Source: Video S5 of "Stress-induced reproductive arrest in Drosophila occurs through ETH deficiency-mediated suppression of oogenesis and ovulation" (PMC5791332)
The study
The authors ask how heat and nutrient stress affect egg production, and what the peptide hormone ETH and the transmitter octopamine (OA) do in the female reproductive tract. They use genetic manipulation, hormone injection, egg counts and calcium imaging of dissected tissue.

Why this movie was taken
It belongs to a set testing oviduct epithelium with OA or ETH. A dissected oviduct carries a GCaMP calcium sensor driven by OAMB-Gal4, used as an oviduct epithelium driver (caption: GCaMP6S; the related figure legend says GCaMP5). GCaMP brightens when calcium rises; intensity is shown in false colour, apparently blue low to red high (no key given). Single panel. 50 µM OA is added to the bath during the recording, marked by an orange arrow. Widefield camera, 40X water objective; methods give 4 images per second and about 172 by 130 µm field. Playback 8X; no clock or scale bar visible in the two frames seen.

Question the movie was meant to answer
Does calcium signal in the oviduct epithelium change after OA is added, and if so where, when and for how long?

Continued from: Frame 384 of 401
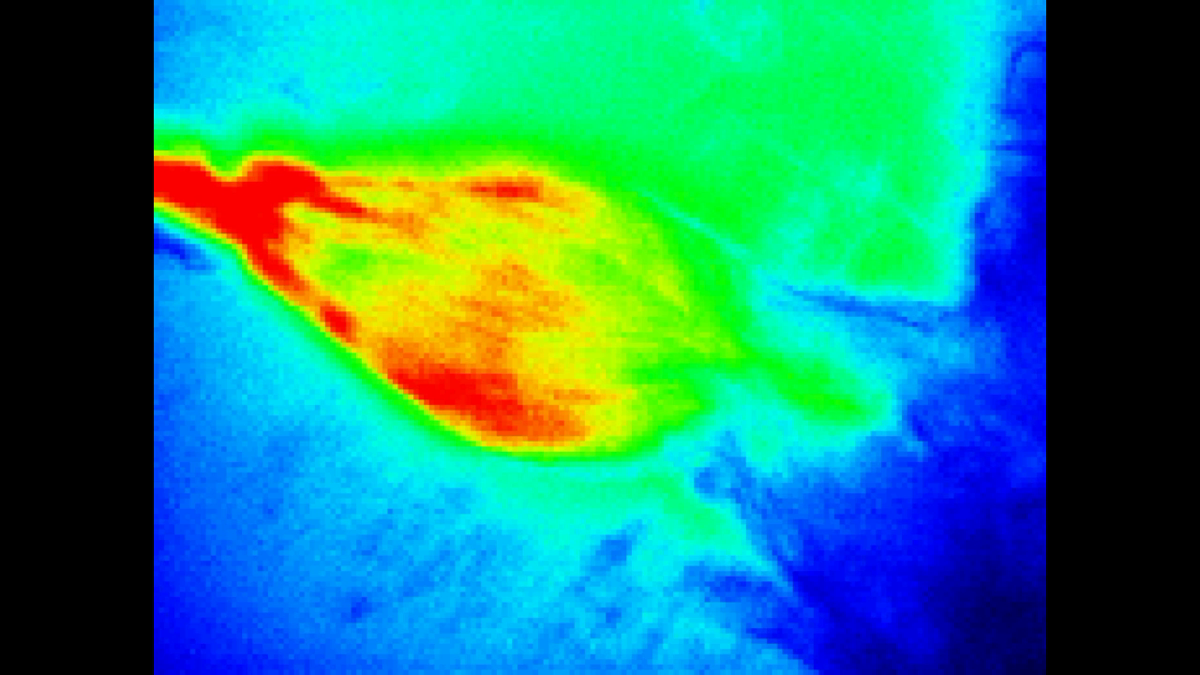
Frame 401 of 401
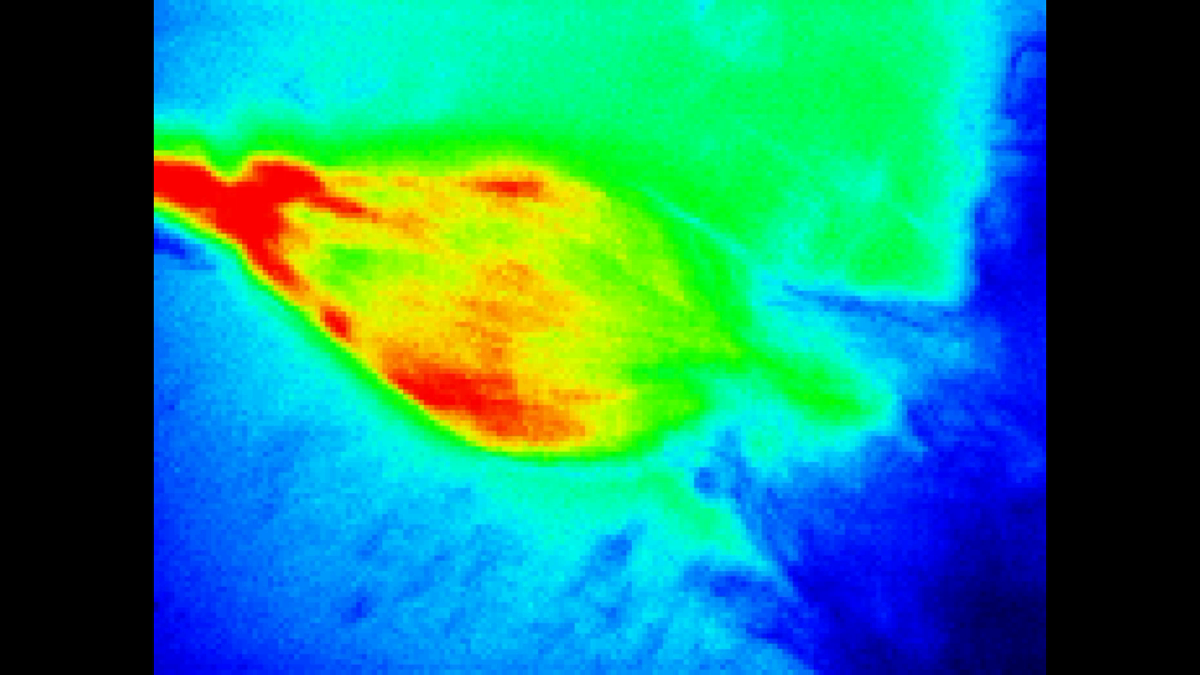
The oviduct wall is still raised in calcium when the recording ends, about 43 seconds after onset if every image was kept, and it is clearing only slowly. Over these last 4 seconds, GCaMP signal slips slightly in the strongest patch along the free edge, whose saturated zone thins a little, while the middle folds barely change. The pumps therefore probably lead a persistent supply by only a small margin, as expected if weakened OAMB signalling or calcium entry continues. The lengthwise creep has stopped, and the narrow arm and broad sheet hold steady; the segment ends about 58 µm wide, some 6 µm or a tenth wider than at the calcium peak.

Across the movie, a quiet wall answered octopamine with a broad, fast rise, a plateau of about 5 seconds, and a slow, incomplete fall during which it widened. The full duration is unknown because recovery was not recorded. The response fits functional OAMB in the epithelium, but without a vehicle control or receptor loss here, neither a direct epithelial action nor OAMB itself is proven, and secretion and ovulation were not measured.

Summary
Octopamine from nerves acts on the oviduct's epithelium and muscle. Earlier work links epithelial OAMB to ovulation through calcium and CaMKII (PMC2650798), and OAMB couples to Gq and phospholipase C (PMC11725921). Times assume 4 images per second with every image kept.

For about 52 s the oviduct wall rested, with no waves or flashes; only the very bright spot crept upward, perhaps from slow focus drift. The addition label appeared around frame 207. At about 55 s the whole field, background included, shifted by up to 0.4 µm, probably as octopamine entered. Near 57 s calcium rose, first in the middle of the segment and toward the broad sheet, then at the free edge, covering most of it within half a second. It climbed in two surges and reached a plateau from roughly 61 to 66 s, probably because release plus entry matched removal, though display saturation hides the true peak. Calcium then fell slowly and was still well above rest at 100 s. The narrow arm responded weakly, and the broad sheet stayed near baseline. The segment crept lengthwise, then stopped, and widened by about a tenth as calcium fell.

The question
Yes, calcium signal rose in the oviduct wall after octopamine addition, and the movie answers this partly. Frames 1 and 209 show rest, 227 to 229 the onset, 233 the climb, 246 to 265 the plateau, and 272 to 401 the decline. The rise was strongest along both edges, through the middle and at the narrowed end. It lasted at least 43 s; its full duration is unknown because recovery was not recorded.

The delay from label to rise is about 5 s, but from the field disturbance it is under 2 s. The dose is unclear: 10 µM on screen, 50 µM in the background. Widefield cannot assign all the signal to epithelium. In the companion ETH movie, oviduct wall shows small spontaneous calcium patches before treatment, but nothing here before octopamine resembles this broad, lasting rise. Without vehicle or OAMB-loss controls the movie does not prove the cause.

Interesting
1. Calcium spread from the middle to both edges within about half a second, dipped in the middle, then surged again (frames 227 to 233). This could mean near-parallel receptor activation, fast coupling between cells, or different depths. It is roughly 100 times faster than IP3-receptor waves in fly wing discs (PMC4980486). I am fairly sure of the speed, not the mechanism. Faster confocal imaging with local octopamine puffs, with and without gap junction block, would test it.

2. The same zones stayed strong or weak during the later rise and the fall (frames 233 and 401). Cells may differ in OAMB or calcium handling, but sensor level or tissue thickness could explain it. I am moderately sure of the pattern. A co-expressed calcium-insensitive fluorophore and OAMB tagging would help.

3. After octopamine the segment travelled about 10 to 12 µm toward the narrow arm, and from the plateau to the end it widened from about 52 to 58 µm. The oviduct's muscle is circular only (PMC1526757), so widening could be its relaxation, or fluid filling the lumen, while the travel needs a pull from elsewhere or bath drift. I am sure of the travel and fairly sure of the widening, not of the cause; flattening or rotation could mimic it. Vehicle addition, with muscle labelled and calcium imaged separately, would test it.

